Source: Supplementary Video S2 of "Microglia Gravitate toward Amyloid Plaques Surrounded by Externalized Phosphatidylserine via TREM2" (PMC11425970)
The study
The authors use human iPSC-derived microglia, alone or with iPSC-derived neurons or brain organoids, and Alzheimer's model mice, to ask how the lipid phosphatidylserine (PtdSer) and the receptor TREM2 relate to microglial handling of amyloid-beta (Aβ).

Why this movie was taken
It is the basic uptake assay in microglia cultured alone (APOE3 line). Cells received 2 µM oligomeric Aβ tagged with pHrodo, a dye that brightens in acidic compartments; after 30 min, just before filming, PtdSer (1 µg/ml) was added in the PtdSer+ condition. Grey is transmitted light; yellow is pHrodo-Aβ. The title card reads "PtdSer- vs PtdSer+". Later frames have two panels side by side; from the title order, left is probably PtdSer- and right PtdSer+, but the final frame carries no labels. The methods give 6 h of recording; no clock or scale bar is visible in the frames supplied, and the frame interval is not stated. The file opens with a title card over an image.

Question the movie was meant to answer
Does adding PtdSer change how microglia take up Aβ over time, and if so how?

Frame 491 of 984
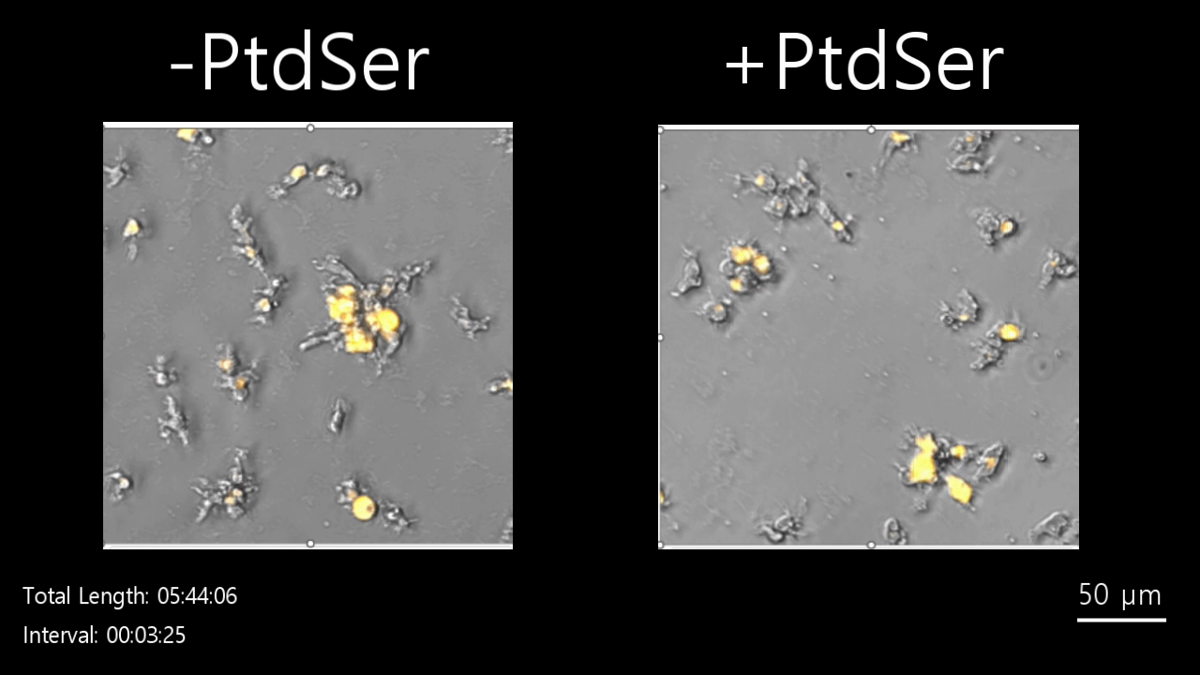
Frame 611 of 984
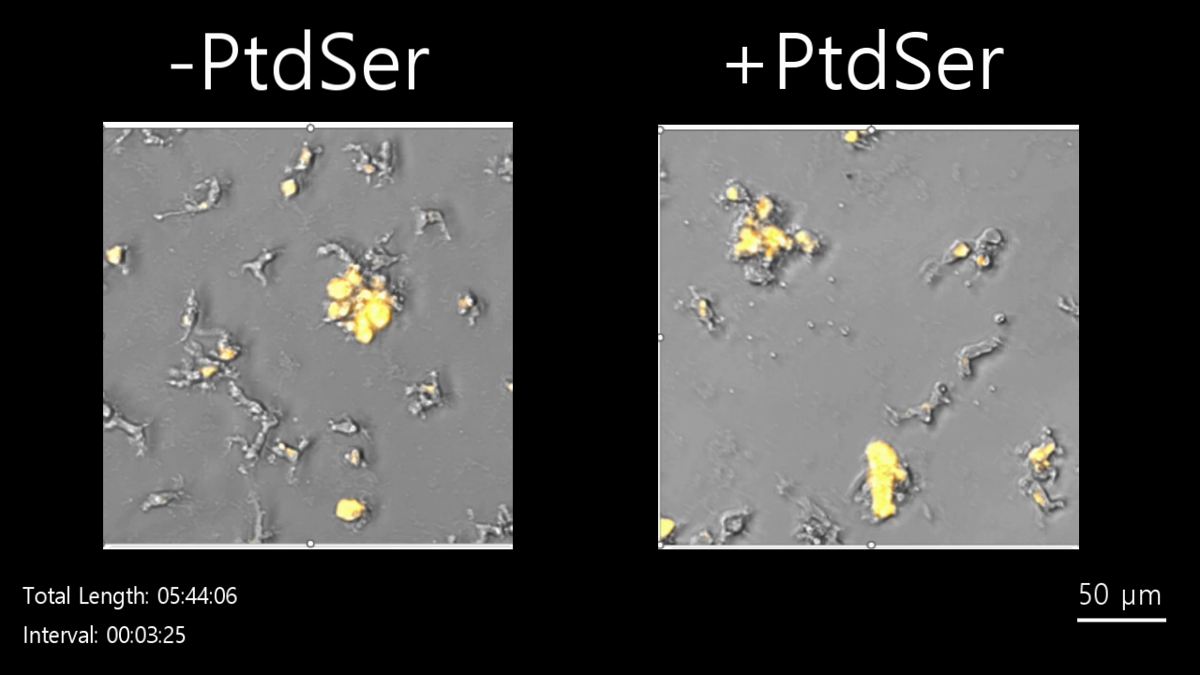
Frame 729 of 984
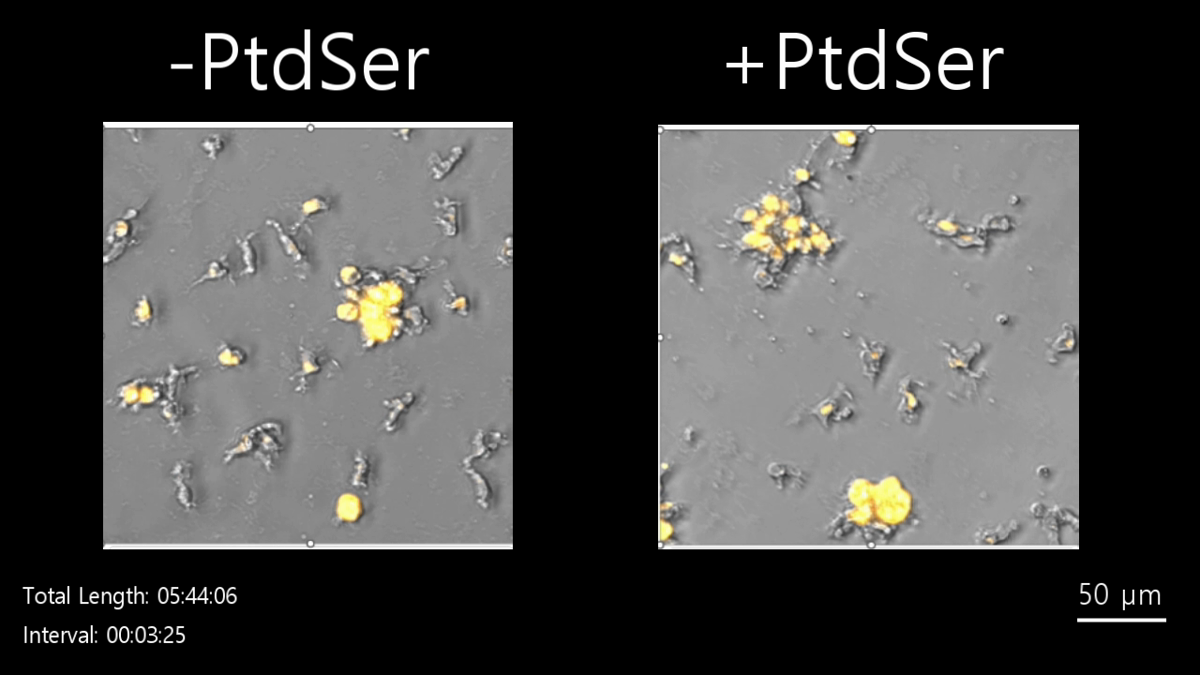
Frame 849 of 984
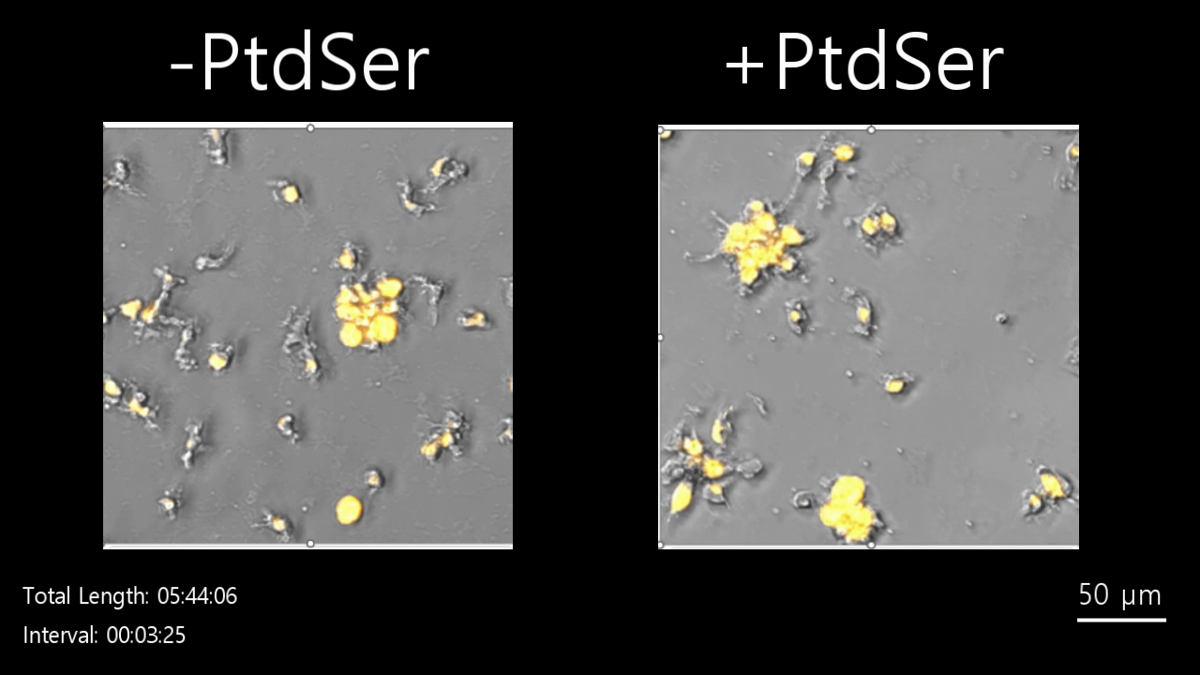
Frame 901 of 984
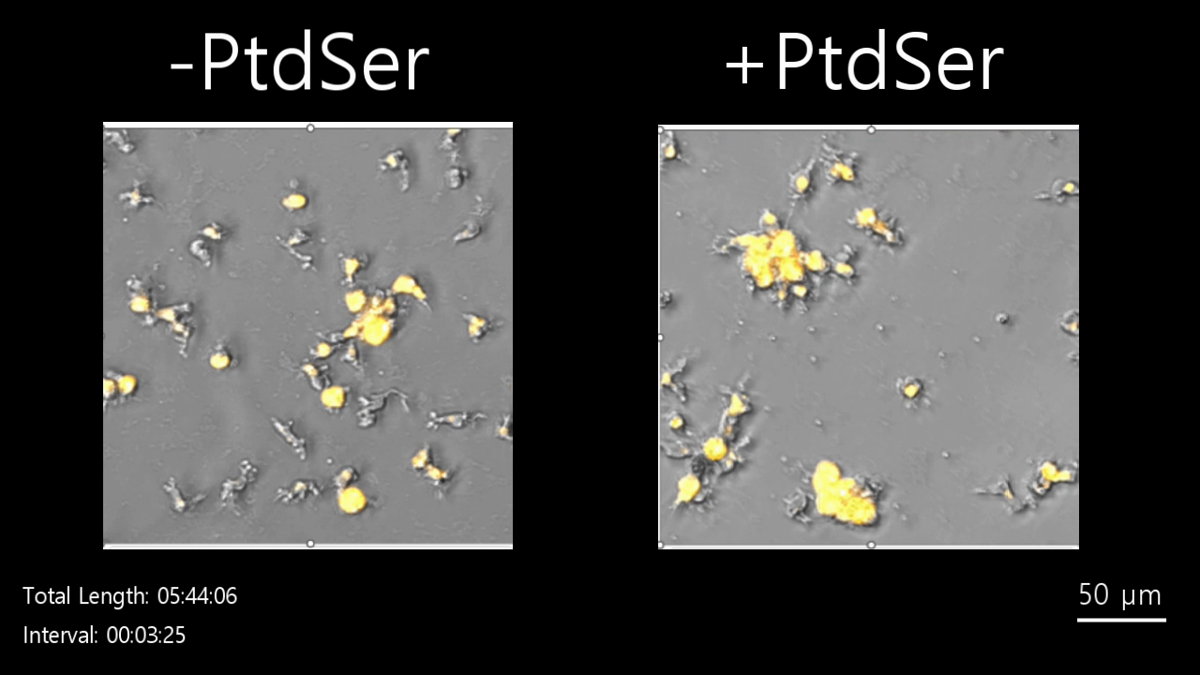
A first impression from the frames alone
Clusters may sort microglia by load: brightly loaded cells stay and pack, weakly loaded cells visit and leave. Seen: bright cells join and stay (a -PtdSer flank cell before 491; +PtdSer single cells joining the upper group before 611 and again near 901). Weakly labelled or dark cells enter the main +PtdSer cluster and leave (about 611-729), or touch it and withdraw (near 901). When they leave, the bright bodies draw into a compact mass (729-742). Inference: Aβ load may change adhesion, cortical tension or motility, so that aggregation is a consequence of load. The opposite causality, with residence in a cluster increasing load, is also possible. A bright body leaving the -PtdSer cluster at 876-901 is a counterexample.

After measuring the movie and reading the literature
Amyloid-loaded microglia may slow; sorting unproven
In two filmed fields of cultured human microglia, both clumps formed before any amyloid signal was displayed and cells entering clumps were not measurably brighter than cells leaving (15 entries, 14 exits), while separate cells with more signal tended to crawl more slowly, a trend that did not hold in every field or with every tracker.

The sorting claim fails the one direct test I could run, and its decisive test, residence time against load at entry, could not be run because cells inside clusters cannot be told apart. Cells entering clusters ranked no brighter among contemporaries than cells leaving (0.42 against 0.39; 15 entries, 14 exits; p=0.72). A looser detector agreed. Both are weak, since many events are brief contacts and the strict one missed the clearest bright exit.

The scenes themselves are mostly real. Two bright cells can be followed into the upper +PtdSer group, one dim cell touches the main cluster at 671 and withdraws, and the bright mass is compact at 731-739. Compaction goes with a thinner dark fringe in both fields, but recurs and is partly built into the measurement. Two sights oppose sorting: a dark crowd stays on the -PtdSer cluster for about 75 min, and at least one large bright body leaves it at 869-903, with dark arms around it just before. Whether it is pulled is untested.

In two of two fields gathering comes before displayed signal: in -PtdSer a tight rosette for about an hour, in +PtdSer a looser group. The paper's Fig. 2a shows the same unlabelled rosette at 0 and 60 min. Visible load therefore did not start these clusters; load below the display threshold is possible, since the authors' curves start above zero.

Outside clusters, cells with more signal tend to move more slowly: raw track-level correlation is significant in two of four panels, and in three of four after allowing for time and size. Against it, the APOE4 +PtdSer panel shows nothing (rho -0.02, n=34), the S2 +PtdSer result vanishes under other settings (p=0.16, 0.17, and 0.63 for net displacement), and one static body carries part of the -PtdSer correlation. Cause is untested.

Slow loaded cells in an existing gathering, with mobile dim neighbours, could look like sorting; I give this about 45%. A local Aβ or PtdSer source is as likely and compatible: Video S3 shows yellow beside a PtdSer aggregate. Death of overloaded cells needs a viability dye.

I opened Figs 2, 5 and 6, which plot uptake per cell area, and word-searched the supplement; Figs 1, 3 and 4 were not opened. I found no speed or sorting analysis. The nearest opened paper, PMC4819607, already shows phagocytes slowed by engulfed material. What is left is an inconsistent correlation for Aβ in human microglia.

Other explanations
1. Load-dependent adhesion or tension sorts cells. For: bright bodies persist, compaction, some dim visitors withdraw. Against: entry 0.42 vs exit 0.39 (15 and 14, weak), gathering first in 2 of 2 fields, at least 1 large bright exit. About 12%.
2. Shared local source or residence raises load. For: gathering first; +PtdSer at first image 89% of yellow in 27% of area; later density in large objects exceeds isolated cells in both S2 fields; S3 shows yellow beside a PSVue aggregate; S7 +PtdSer ends with 70-82% of yellow in large objects. Against: -PtdSer at onset 37% of yellow in 59% of area; S7 -PtdSer only 0-19% of yellow in large objects. About 50%; compatible with the best explanation.
3. Brightest bodies are dying or rounded, with dim cells as scavengers. For: smooth immobile bodies; dark arms round 1 body at 869. No viability dye: untested. About 25%; not exclusive.
4. Clipping and merged bodies exaggerate contrast; surely contributes.
5. Chance in few events from two fields: about 20% for the entry/exit pattern.

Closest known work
Nearest, opened: PMC4819607, zebrafish macrophages and microglia slow after engulfing debris, and storage- or bead-filled ones migrate poorly. Same: phagocytic load with slow movement. Differs: species, cargo, no in vitro clusters. Left as new: only a correlation for pHrodo-Aβ in human iPSC microglia, not consistent across panels.
PMC8527836, opened: overloaded microglia pass alpha-synuclein to naive cells. Same: loaded and less loaded cells interact. Differs: cargo transfer, not shown here.
PMC8737330 (abstract): microglia carry Aβ in vivo. PMC2878297 (abstract): microglial chemotaxis to Aβ aggregates. Source PMC11425970 (opened): gathering at PtdSer-positive Aβ. My searches returned no load-based sorting of microglia.

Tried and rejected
Entry/exit detection, loose and strict: no load difference, but contaminated by grazing contacts; not a disproof. The strict detector missed the large bright exit at 879 that the loose one found. Yellow share in large objects: depends on merging of neighbours. Pooled step-level load-speed: pseudo-replicated; replaced by tracks, though one body may still give several tracks. 729-742 compaction as special: rejected. Not run: residence per cell, track-level test without the static body, entry/exit in S7.

